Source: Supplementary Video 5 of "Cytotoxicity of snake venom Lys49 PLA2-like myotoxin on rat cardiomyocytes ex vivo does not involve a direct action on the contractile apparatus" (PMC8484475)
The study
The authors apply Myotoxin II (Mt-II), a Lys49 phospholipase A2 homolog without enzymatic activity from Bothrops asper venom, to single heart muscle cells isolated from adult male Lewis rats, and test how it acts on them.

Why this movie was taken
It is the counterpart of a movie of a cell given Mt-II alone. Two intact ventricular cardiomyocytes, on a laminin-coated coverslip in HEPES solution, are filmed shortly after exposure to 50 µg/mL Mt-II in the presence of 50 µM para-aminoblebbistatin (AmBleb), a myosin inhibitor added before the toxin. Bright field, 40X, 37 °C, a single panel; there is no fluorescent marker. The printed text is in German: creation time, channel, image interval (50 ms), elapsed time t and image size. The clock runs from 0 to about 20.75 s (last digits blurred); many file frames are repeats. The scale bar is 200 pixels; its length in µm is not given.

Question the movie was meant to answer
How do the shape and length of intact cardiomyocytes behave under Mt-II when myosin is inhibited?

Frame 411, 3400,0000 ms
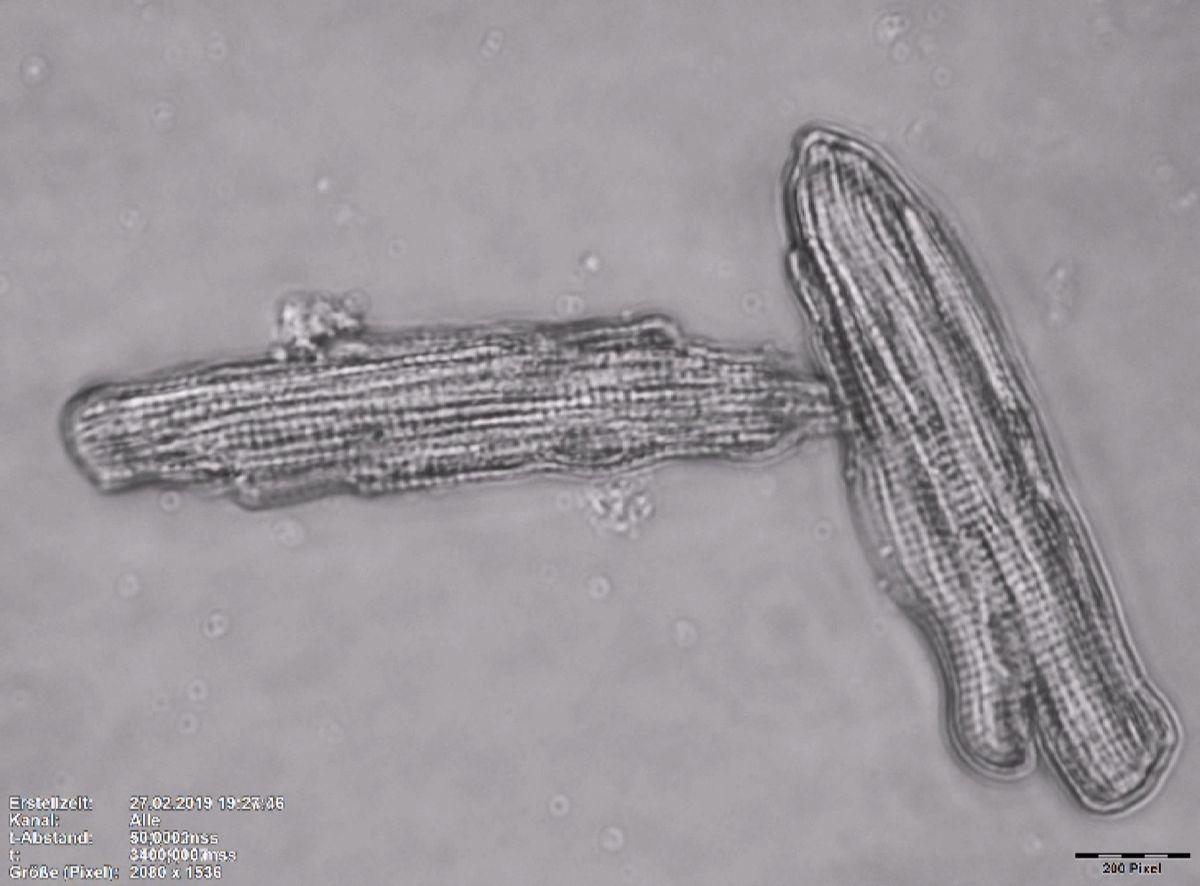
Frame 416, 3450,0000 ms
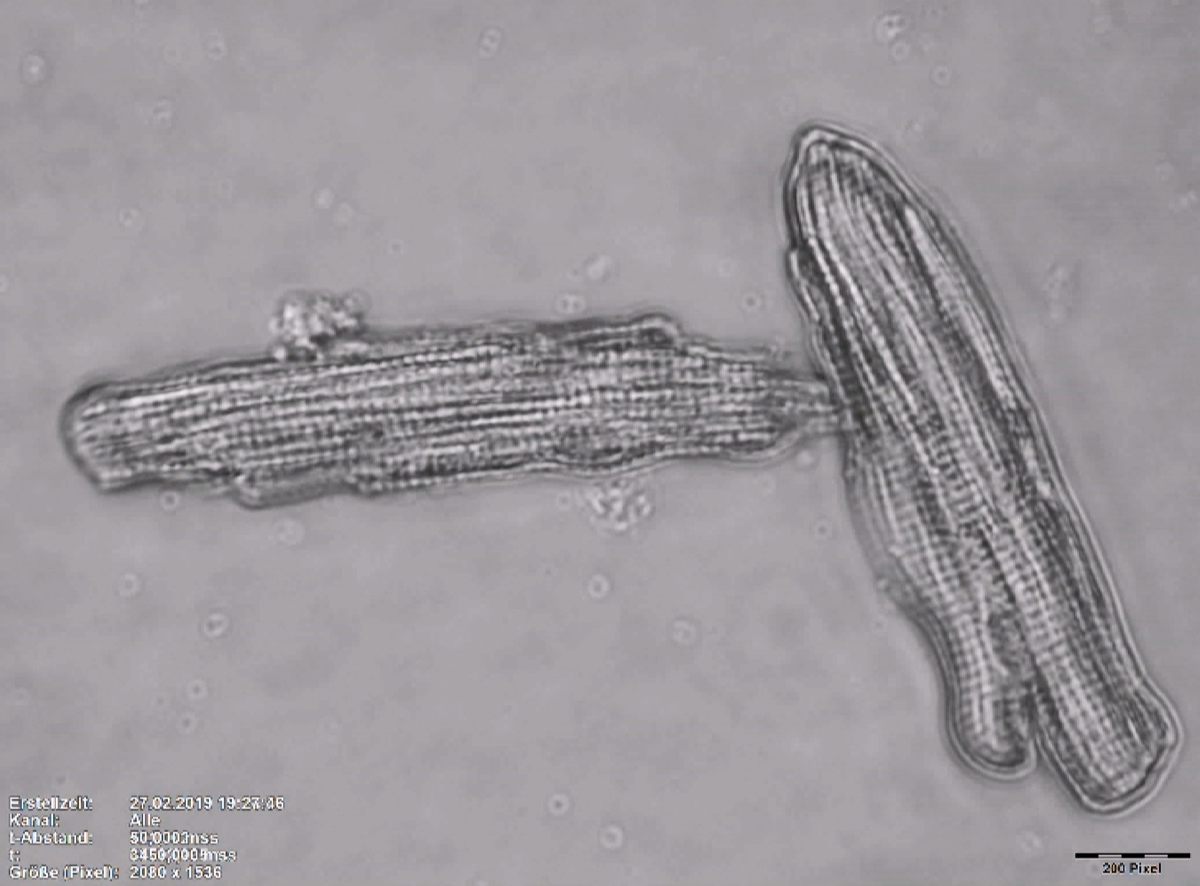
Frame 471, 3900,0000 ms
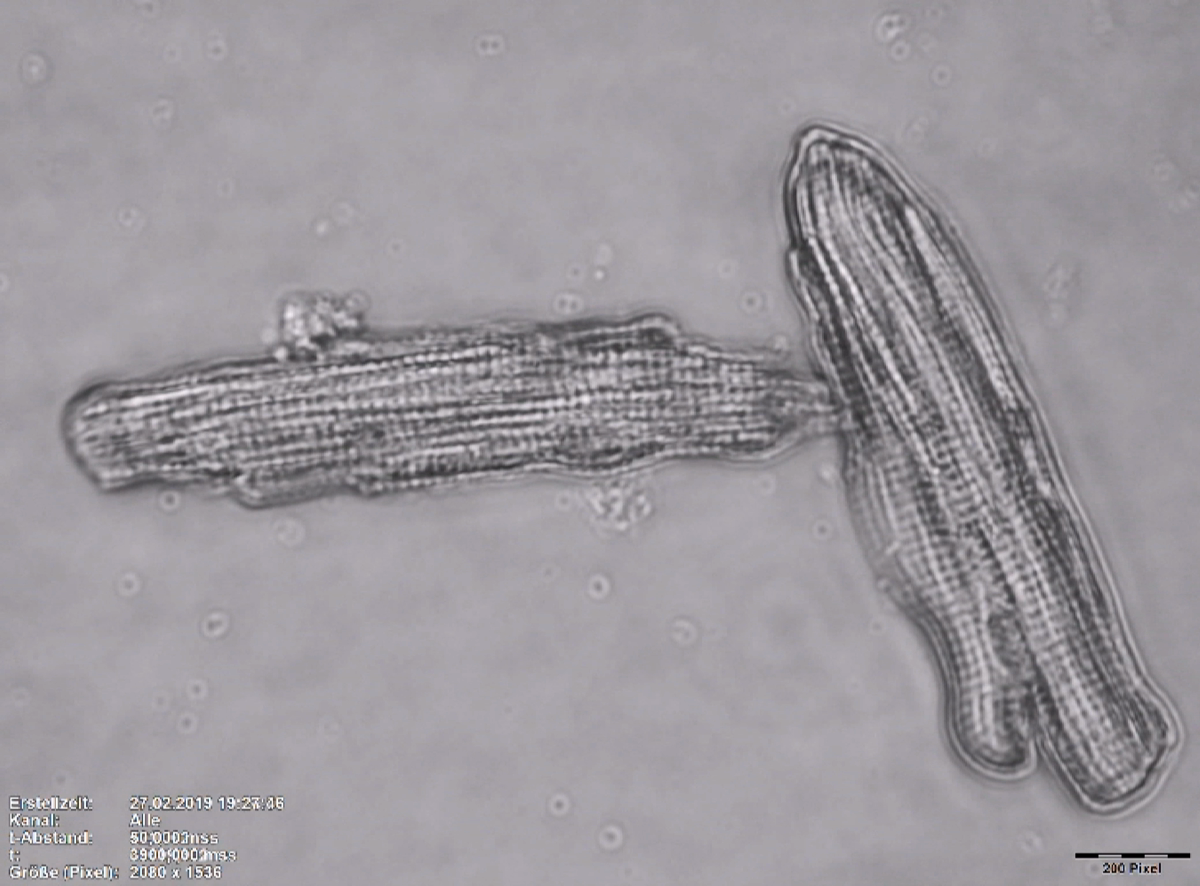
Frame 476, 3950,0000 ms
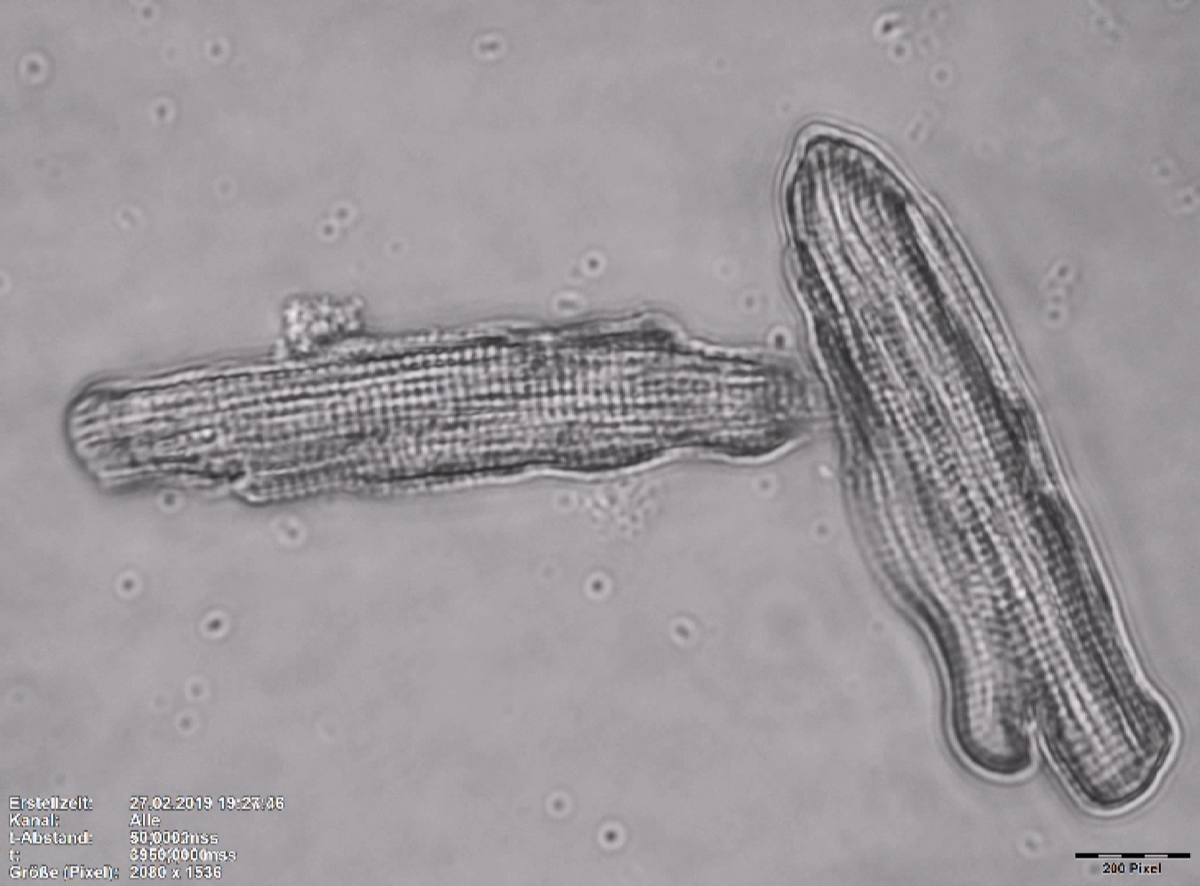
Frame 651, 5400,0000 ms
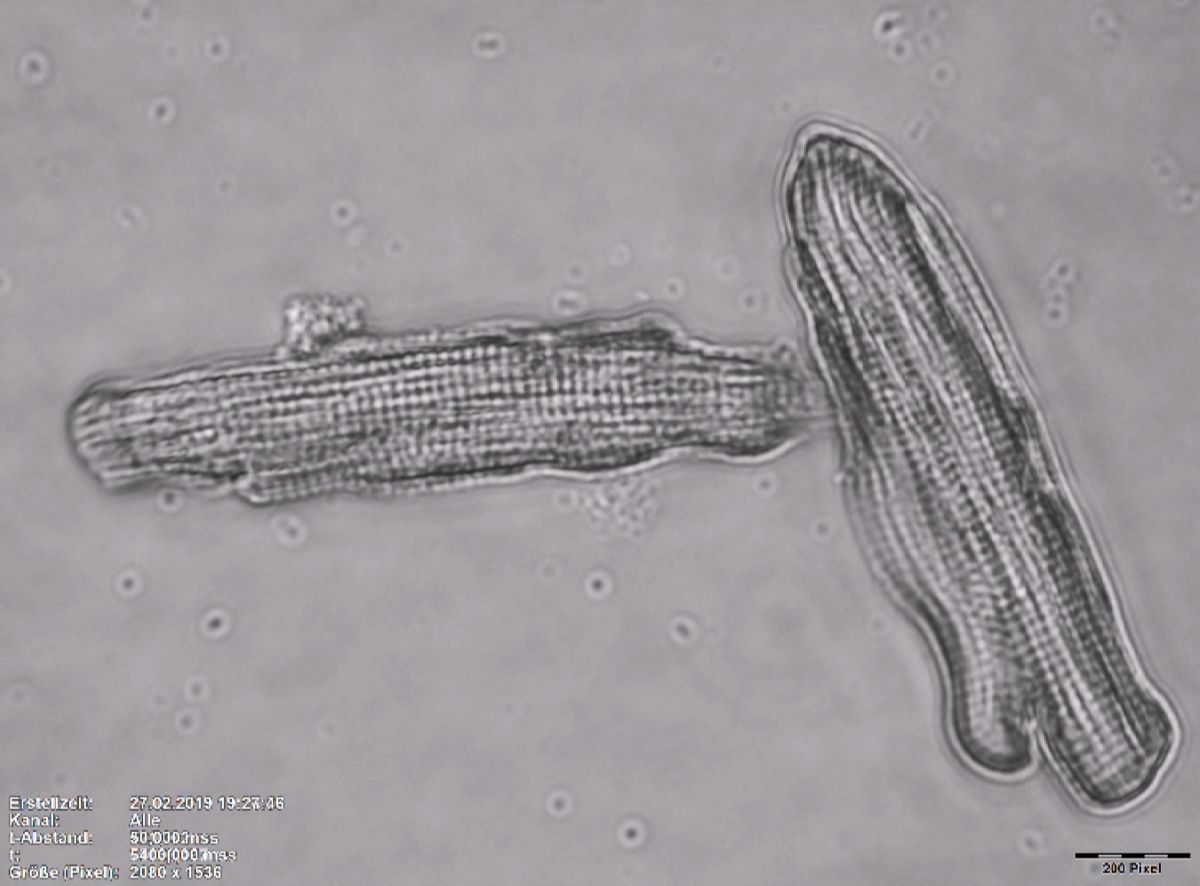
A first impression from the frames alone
Seconds-long contracture starts mid-cell and spreads to both ends despite the myosin inhibitor. The striated lattice shortens from about 2 s, fastest at about 8 to 11 s, and ends about 18% shorter with striations still present. The middle sarcomeres lead and level off while the end sarcomeres go on shortening. The cell also widens, so this is true contraction. In myocytes generally a calcium wave crosses a cell in about a second, so a spread this slow needs another explanation. It could be a slowly advancing leak or calcium overload, ATP loss that recruits rigor bridges, or end sarcomeres held back by adhesion. A local, time-dependent loss of AmBleb block, for example under illumination, is less likely but untested here. The background predicts suppression of shortening, not an ordered slow contracture.

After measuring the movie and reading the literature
One poisoned heart cell shortens middle first
In one heart muscle cell given a snake venom toxin with its myosin motor largely blocked, the cell still shortened by about a fifth, and its middle was half-way about 4 to 6 seconds before its two ends, while the one neighbour touching it did not shorten.

What cannot be tested comes first. The movie has no calcium, membrane-entry or ATP signal; no movie shows AmBleb alone under this light; and only 1 of the 2 cells shortens. The order below is therefore one cell, and its cause is inferred.

The movie's caption says the myosin inhibitor precludes hypercontraction. The collapse seen in the 1 toxin-only cell of Video 4 is indeed absent. But the abutting cell shortens by 18.8% and widens by about 11-15% at three mid-to-right positions. The touching neighbour, tracked in the same frames by the same method, changes length by at most 0.02%, so drift, focus and a field-wide effect of light are poor explanations.

Mid-cell reaches half of its final strain at about 9.1 s; both ends do so at about 14-15 s, with intervals that do not overlap the centre. Upper and lower halves of the cell agree. Late in the movie the middle has nearly stopped while both ends go on. A small mid-cell lead exists before the second focus step too.

Several measurements speak against a clean wave. The time to reach 3% shortening is not ordered: 290 pixels is later than the left end. The left side is a step, not a ramp. FFT sarcomere spacing agrees at 280, 360, 520, 680 and 720 pixels, disagrees at 240, and is lost in parts of the middle. The fitted speed of about 7.5 µm/s is a summary, with a scale estimated from Fig. 6c.

The best explanation, about 50%, is regionally staggered activation: a local leak or calcium overload nearer mid-cell, read out by residual myosin force. The authors already attribute the partial shortening of this cell to calcium under strong myosin inhibition. In Video 1, 1 cell crumples slowly from one end. This supports slow spread from a local start, but counts against a mid-cell origin as a rule; the Video 4 cell counts against slow spread without the inhibitor. Near-uniform activation with regional mechanical differences (about 22%) and rigor (about 20%) remain open. Adhesion alone should let the ends lead (inference).

The nearest paper is the source itself: Fig. 6c shows start and end pictures. What is left as new is the regional timing in one cell. Figs 4, 6 and S2 were opened; Figs 1-3, 5 and 7 were not.

Deciding test: a calcium dye with a membrane-entry dye in several AmBleb-treated cells. The leak reading predicts dye entry and calcium first where shortening leads; uniform activation predicts calcium everywhere at once; rigor predicts shortening without a matching calcium front.

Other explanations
1. Rigor after local or regional ATP loss (about 20%). For: slow, irreversible, one cell at a time. Against: glucose, pyruvate and creatine in the bath. Not excluded; may act with Ca2+.

2. Near-uniform activation, with regions differing in load, attachment or starting sarcomere length (about 22%). For: low-strain onset is not strictly ordered; left-end sarcomeres start longer (13.4-13.7 px against about 12); the left arm is a step; the right end abuts the neighbour. Against (inference): adhesion or drag spread along the cell loads the middle most, so ends should lead; both ends lag.

3. Local loss or uneven loading of AmBleb (about 5%). Against for light: the neighbour in the same light is static; AmBleb alone holds sarcomere length steady for about 30 s in Fig. 6a, in another set-up. Uneven loading is untested.

4. Focus, drift or tracking artefact as the cause of the order (about 2%). Against: static neighbour, widening, order on both sides of the focus step, FFT agreement at most readable windows.

5. Ordinary Ca2+ wave (about 1%): no relaxation follows.

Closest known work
Nearest: PMC8484475 (source; passages and figures opened). Same cell, partial shortening and a calcium reading are already there. Left as new: only the regional timing in this one cell.
PMC13705572 (passages opened): viper PLA2 on rat cardiomyocytes, Ca2+ fluctuations, hypercontracture, membrane rupture; the passages found describe no within-cell order.
PMC10253216 (passages opened): cobra cardiotoxins, Ca2+ and contracture; cites spread BETWEEN cells through gap junctions (Ruiz-Meana 1999, not opened).
PMC10499977 (passages opened): Mt-I/Mt-II on skinned skeletal fibres, AmBleb as force inhibitor; no intact-cell spread in the passages found.
PMC9463647 (passages opened): pressure-induced slow contraction needing actomyosin; different trigger.
PMC12872633 (not opened): myosin inhibitors against rat myocyte hypercontracture.
Eight searches gave no paper on a within-cell contracture front under a myosin inhibitor; older single-myocyte literature is poorly covered, so this is weak evidence.

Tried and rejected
Drift or focus artefact: rejected by the static neighbour. Splice: clock continuous. First tracking run on wrong rows: discarded. Adhesion or drag delay alone: predicts ends first. Whole-field light or drug loss: neighbour static. Front law (constant speed or diffusive): not decidable. My earlier ideas that each region stops at one set sarcomere length, and that the movement is a clean constant-speed wave, are dropped: final local strain varies from about -15 to -22% and low-strain onset is not ordered.

